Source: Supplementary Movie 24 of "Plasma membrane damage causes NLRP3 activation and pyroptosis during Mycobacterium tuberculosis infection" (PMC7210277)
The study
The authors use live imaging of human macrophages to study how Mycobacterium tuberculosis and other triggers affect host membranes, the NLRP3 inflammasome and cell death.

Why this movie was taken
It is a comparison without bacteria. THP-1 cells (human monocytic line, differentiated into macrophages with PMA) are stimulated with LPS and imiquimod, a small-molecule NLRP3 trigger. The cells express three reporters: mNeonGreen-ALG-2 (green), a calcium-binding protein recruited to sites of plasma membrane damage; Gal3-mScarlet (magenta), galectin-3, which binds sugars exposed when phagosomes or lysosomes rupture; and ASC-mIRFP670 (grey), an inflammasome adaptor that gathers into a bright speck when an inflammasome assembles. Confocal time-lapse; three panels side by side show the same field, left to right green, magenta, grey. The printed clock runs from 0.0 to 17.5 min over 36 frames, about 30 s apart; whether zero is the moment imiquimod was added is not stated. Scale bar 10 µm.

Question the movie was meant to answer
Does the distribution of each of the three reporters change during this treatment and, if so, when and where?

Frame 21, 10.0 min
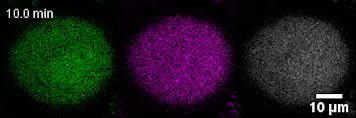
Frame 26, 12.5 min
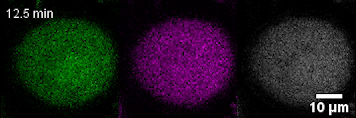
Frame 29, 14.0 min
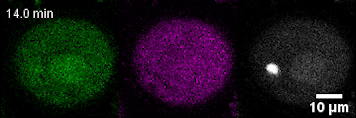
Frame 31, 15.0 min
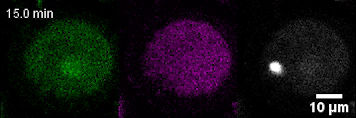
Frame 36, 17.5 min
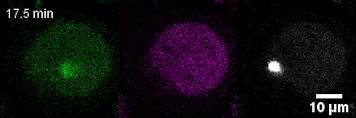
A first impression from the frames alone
ALG-2 gathers around the inflammasome for one time point, within half a minute of the speck appearing. Seen: ALG-2 is unpatterned here at 13.0 min, forms a broad patch centred on the speck at 13.5, up by about two thirds, and is mostly gone by 14.0. Galectin-3 at the same place is unchanged, and the speck stays saturated while the patch fades. Thicker cytoplasm and ASC bleed-through are therefore unlikely. Known: ALG-2 binds membranes when calcium rises. Inference: a short local calcium rise near the assembling inflammasome, before the cell dims or contracts. Its source could be first gasdermin pores above or below the plane, or ER or lysosomal stores. Brief ALG-2 capture by the growing speck is also possible. The pulse comes after the speck is first visible, so it looks like an early output and not the trigger, although 30 s sampling leaves room for an earlier start.

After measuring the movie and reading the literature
Brief one-sided ALG-2 flash after inflammasome forms
In one of four macrophages examined, a calcium-sensing repair protein gathered for about one 30-second frame on the side of the cell holding the newly formed inflammasome, just before the cell dimmed and shrank from about that side; why it did so was not tested.

One cell, one event: that is the size of this finding. The test that could be run, looking for a repeat, came out against it: 0 of 2 other readable cells. The tests of cause, a calcium sensor or gasdermin knockdown in this condition, do not exist in the movies.

What is seen is real. At 13.0 min the ASC speck is visible and ALG-2 is even. At 13.5 min ALG-2 near the speck is 1.75 times its earlier level; at 14.0 it is 1.18, and it then falls with the cell. Galectin-3 in the same spot does not rise, and the jump is about twelve times ordinary frame-to-frame scatter. Thickness and bleed-through are unlikely.

The description needs correcting. There are two foci: one within about 1 µm of the speck, one about 8 µm away at the nuclear edge facing it, inside a broader rise on that side of the cell. The strongest rise is not at the speck. ALG-2 thus gathers on one side and not simply around the inflammasome. In the next frame ALG-2 and galectin-3 start to fall. A frame later the outline pulls in, at first most in the sectors flanking the speck direction, later more to the lower-left.

The order suggests calcium entering as the membrane first gives way on that side. In the paper's calcium movie, an ALG-2 event with a Calbryte-590 rise also shows ALG-2 at the damaged edge and the nearby perinuclear region. But there ALG-2 stays for minutes and calcium rises cell-wide, so the match is partial. Gasdermin pores are a natural source, given gasdermin-dependent leakage within minutes of the speck. Internal stores remain possible. Capture by the speck is unlikely, since ALG-2 fades while the speck still grows.

The nigericin cell, at the same 30 s interval, leaks with no flash (1.01, 1.02, 0.98 at its speck). The Mtb cell shows none at 45 s, and the silica channel is too dim to judge. A brief flash could be missed, so absence is weak evidence, but the match with speck position has about a one-in-twelve chance of being coincidence.

The paper prints this frame, unmarked, in Supplementary Fig. 7e as the 'ASC speck' time point. Its statement that no ALG-2 recruitment preceded the inflammasome holds. Gasdermin pores admitting calcium, and ESCRT-linked repair of such pores, are already known. What remains is one example of brief, one-sided ALG-2 recruitment after the speck, worth scoring across the authors' 132 imiquimod cells.

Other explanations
1. Calcium from ER, Golgi or lysosome stores. For: perinuclear focus; ALG-2 acts at ER exit sites and lysosomes (abstract PMC10907313); no peripheral crescent. Against: no Gal3 accumulation, though Gal3 reports only gross rupture; leakage follows at once. About 25%.
2. ALG-2 captured by the growing speck. For: one focus within about 1 µm of it. Against: patch wider than the speck, second focus 8 µm away, fading to 1.18 while ASC is still rising; not seen at the nigericin speck (1.01, 1.02, 0.98). About 5%.
3. Calcium-independent redistribution of ALG-2 in the dying cell, for example from nucleus or organelles. Not excluded. About 12%.
4. Thickness, focus or movement. Against: Gal3 at frame 28 is 1.03 in the disc and 1.00 in the cell. Below 5%.
5. ASC bleed-through. Against: ASC persists while green falls; second focus has no speck; nigericin speck gives no green. Below 2%.
6. Noise, compression or splice. Against: about 12 SD, and the same pattern in the printed figure. Below 2%.
Qualifier to all: the match between flash and speck position may be chance. The patch core (498 px) covers 8% of the 6151 px cell, about 1 in 12, from one cell.

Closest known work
Nearest opened: PMC7210277 (source; passages). Same: ALG-2 recruitment with Ca2+ influx at damaged plasma membrane, in the same cell line, and this frame is printed. Differs: those events come before the speck, with Mtb or silica; post-speck recruitment is not described.
Nearest for mechanism, opened (passages; preprint): PMC13345548, GSDMD pores let in calcium, which causes ALIX cleavage. Differs: passages found show no ALG-2 imaging beside a speck.
PMC12501301 (opened, passages): ALIX-mediated repair of GSDMD pores; no ALG-2 reporter or speck position in passages found.
Abstracts only: PMC9592600 (calcium-triggered ESCRT-III repair of gasdermin pores, tumour cells); PMC9436306 and PMC10907313 (ALG-2 binds membranes in calcium; plasma membrane, lysosome, ER exit sites); PMC6491720 (ALG-2 and ALIX at plasma membrane injury). The source's ref. 100 on ESCRT repair of GSDMD pores was not opened.
Left as new: one example of brief one-sided ALG-2 gathering just after a speck appears.

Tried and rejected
Rejected: focus or thickness (Gal3 flat at frame 28), bleed-through, noise, splice (see rivals).
Same disc test at other specks, first speck frame onward. Nigericin, Movie 23, 30 s: 1.01, 1.02, 0.98, 0.80; cell-wide rise map 19-25, no jump (pre-speck 14-18). Mtb, Movie 20, about 45 s: 0.98, 1.02, 0.98, 0.86; a 30 s flash could be missed, and bacterial ALG-2 foci (map 48-72 throughout) make the cell-wide test unusable. Silica, Movie 22: 1.15, 1.09, 1.24, 1.42, but pre-speck values range 0.77-1.29 in a dim channel: uninformative, counted neither way.
Results against my reading: no repeat in 2 readable cells; nigericin cell leaks without a flash; the strongest ALG-2 rise is not at the speck; later retraction centres lower-left of it; the flash is far shorter than the calcium-linked event in Movie 17, where Calbryte rises cell-wide.
Searches found no report of ALG-2 or local calcium at an ASC speck; they cover only openly licensed titles and abstracts.

